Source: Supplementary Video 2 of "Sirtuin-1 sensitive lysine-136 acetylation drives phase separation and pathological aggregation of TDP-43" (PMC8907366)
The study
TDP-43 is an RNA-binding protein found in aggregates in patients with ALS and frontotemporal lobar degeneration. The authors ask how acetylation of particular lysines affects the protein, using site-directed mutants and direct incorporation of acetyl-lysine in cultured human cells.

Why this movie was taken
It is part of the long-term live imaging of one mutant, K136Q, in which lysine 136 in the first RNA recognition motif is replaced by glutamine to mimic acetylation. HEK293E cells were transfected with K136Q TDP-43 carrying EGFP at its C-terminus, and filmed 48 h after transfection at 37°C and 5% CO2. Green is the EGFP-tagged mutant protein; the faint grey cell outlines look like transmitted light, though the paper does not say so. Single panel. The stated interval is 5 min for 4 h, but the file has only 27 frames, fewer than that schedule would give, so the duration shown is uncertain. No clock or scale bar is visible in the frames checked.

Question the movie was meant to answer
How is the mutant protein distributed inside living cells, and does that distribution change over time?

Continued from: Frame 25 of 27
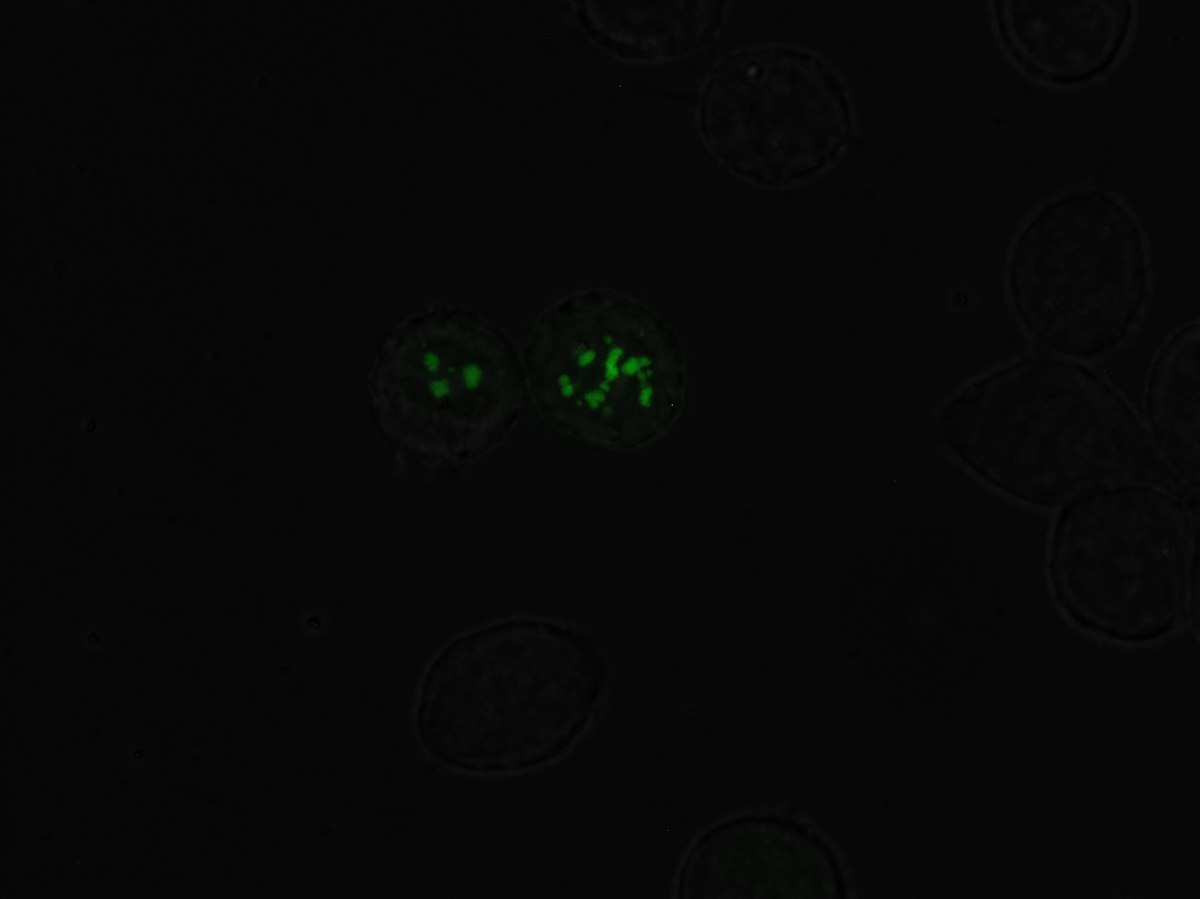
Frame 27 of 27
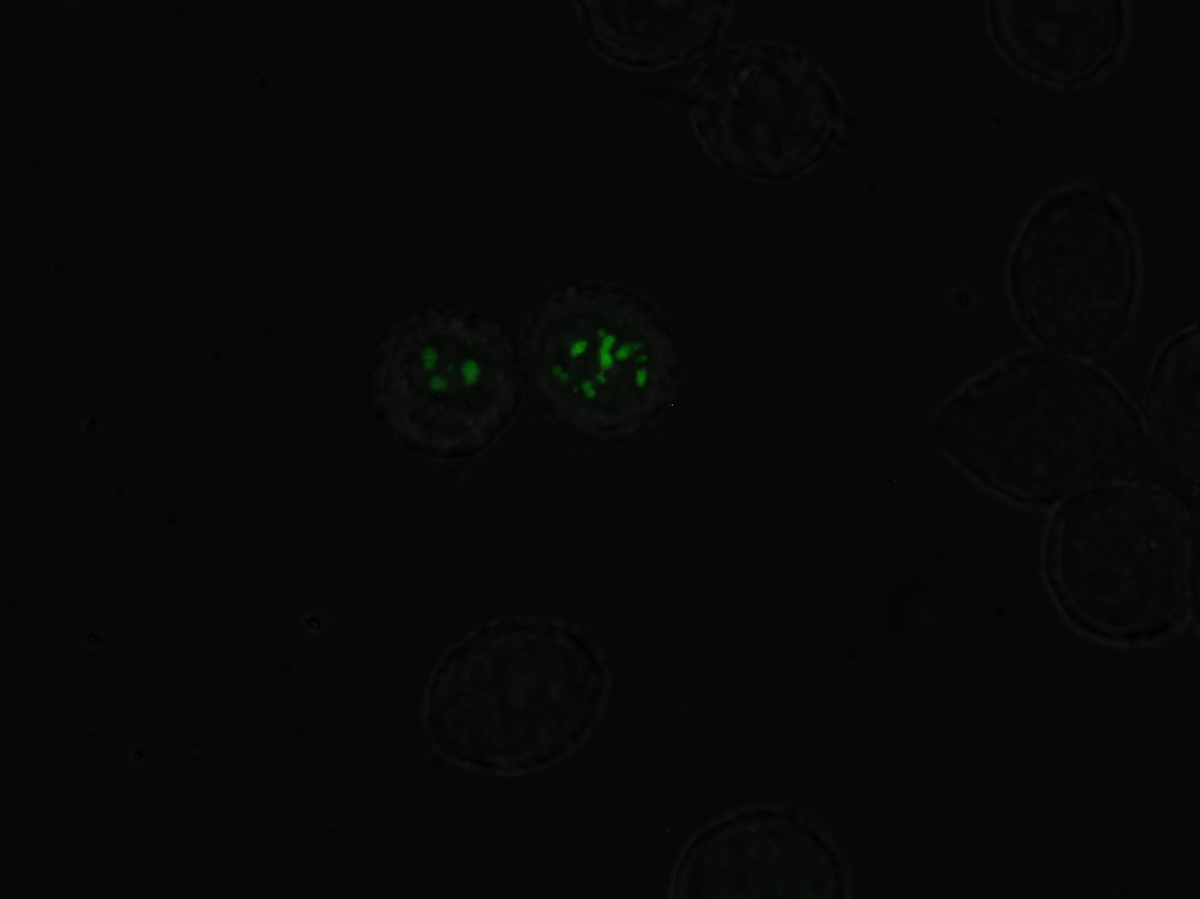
The mutant TDP-43 stays condensed to the end, and both rounded cells hold their shape without dividing. In the brightest cell the foci shift together and keep their order. The left-hand doublet dims, the clover loses visible lobes and the faint lowest focus disappears, while the central mass stays bright. Such uneven, side-dependent fading fits a compartment tilting or rising out of focus better than general dissolution, though local loss of protein is not excluded.

The last trace of the upper-left pair's outer member fades beside its unchanged elongated partner, consistent with a focus leaving the plane rather than fusing. The central mass also remains lobed.

In the neighbour, diffuse protein still surrounds the three main bodies in a bounded region, and in transmitted light a smooth central zone is set off from the granular cytoplasm around it. Both suggest an intact nucleus and make rounding by mitosis less likely there. The brightest cell's glow again grades smoothly past the cell edge, so it gives no sign of protein escaping to the cytoplasm.

Overall, the mutant forms persistent, very probably nuclear condensates that move with their compartment and rarely coalesce convincingly. A viscous or gel-like material would explain this, but so would chromatin keeping fluid bodies apart: condensates of another acetylation mimic, 2KQ, recover rapidly after photobleaching in living cells (PMC13553071). Only such a test could settle it here.

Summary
TDP-43 normally binds RNA in the nucleus, and its C-terminal tail drives self-association. The K136Q mimic binds RNA less well and forms nuclear foci in other work (PMC10567115), so it probably condenses because RNA no longer keeps it soluble. The mutant was already demixed at frame 1, 48 h after transfection, with about 30 foci in the brightest cell, fewer in its neighbour, and diffuse nuclear protein with tiny puncta in two dim cells. Later times are given as frames because the interval is uncertain.

Through frame 8 the foci jostled, exchanged contacts and rocked as groups. The brightest cell's bridge to a cell below broke over frames 8 to 10. From frame 8 to 13 the two arrays turned in opposite senses; the neighbour's then swung back by frame 17, and several apparent mergers there reopened. Many bodies stayed lobed, but a satellite joined the brightest cell's lowest focus by frame 6, which then became rounder and did not reopen. The neighbour rounded up by frame 19 and the brightest cell by frame 23 to 25, without dividing by frame 27. Fewer, dimmer foci remained visible, mainly through bleaching and foci leaving the focal plane, with some fusion or dissolution possible.

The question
The movie answers this partly. Mutant TDP-43 is concentrated in many foci within one compact region of each bright cell, with no cytoplasmic assemblies (frames 1, 8 and 13). That region is very probably the nucleus: in the dim cells the diffuse protein fills a sharply bounded, nucleus-shaped area and leaves the cytoplasm dark. The pattern persists to frame 27, while positions and contacts change. The loss of signal, 72 to 84% over the movie in dim and bright cells alike, is largely bleaching. The brightest cell loses more than a dim cell between frames 21 and 25 (42% against 17%), and its glow does not stop at the cell edge, so defocus rather than escape to the cytoplasm is the likely reason. One focal plane still cannot separate fusion or dissolution from depth. There is no nuclear marker, saturation hides the early dilute pool, and the onset of the large foci was not filmed here; in the companion recording of the same mutant, a nucleus with nearly even protein breaks up into foci within 11 frames. With no wild-type control, the pattern cannot be attributed to the mutation.

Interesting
First, most foci touch, stay lobed and often separate again (frames 1 to 21), while one pair in the neighbour (frames 1 to 3) and the brightest cell's lowest focus (frames 4 to 13) look like real, sometimes slow fusion. This could mean viscous or gel-like bodies, or fluid ones kept apart by chromatin; another acetylation mimic, 2KQ, forms condensates that recover rapidly after bleaching (PMC13553071). I am moderately confident of the rarity of fusion, because overlap in depth can mimic contact. Fast three-dimensional imaging would test contacts, and half-bleaching single foci would test internal mobility.

Second, the foci turn as groups, by about 14° in the brightest cell and 27° the other way in the neighbour between frames 8 and 13, and the neighbour's turn reverses by about 24° by frame 17. Rocking nuclei pulled by motors or the cytoskeleton could do this, with chromatin caging the foci; in the brightest cell, recoil after the broken bridge may contribute. I am fairly confident of the collective motion but less so of its cause. A DNA dye and lamin marker, with dynein inhibition or microtubule depolymerisation, would test it.

Third, both bright cells round up one after the other (frames 17 to 25), leaving fine fibres behind. An untransfected cell does the same by frames 25 to 27, so light or culture stress is at least as plausible as mutant toxicity. The neighbour's bounded nuclear pool at frame 27 argues against mitosis there. Confidence in any cause is low. Chromatin and death reporters, with wild-type, EGFP-only and lower-light controls, would separate these.

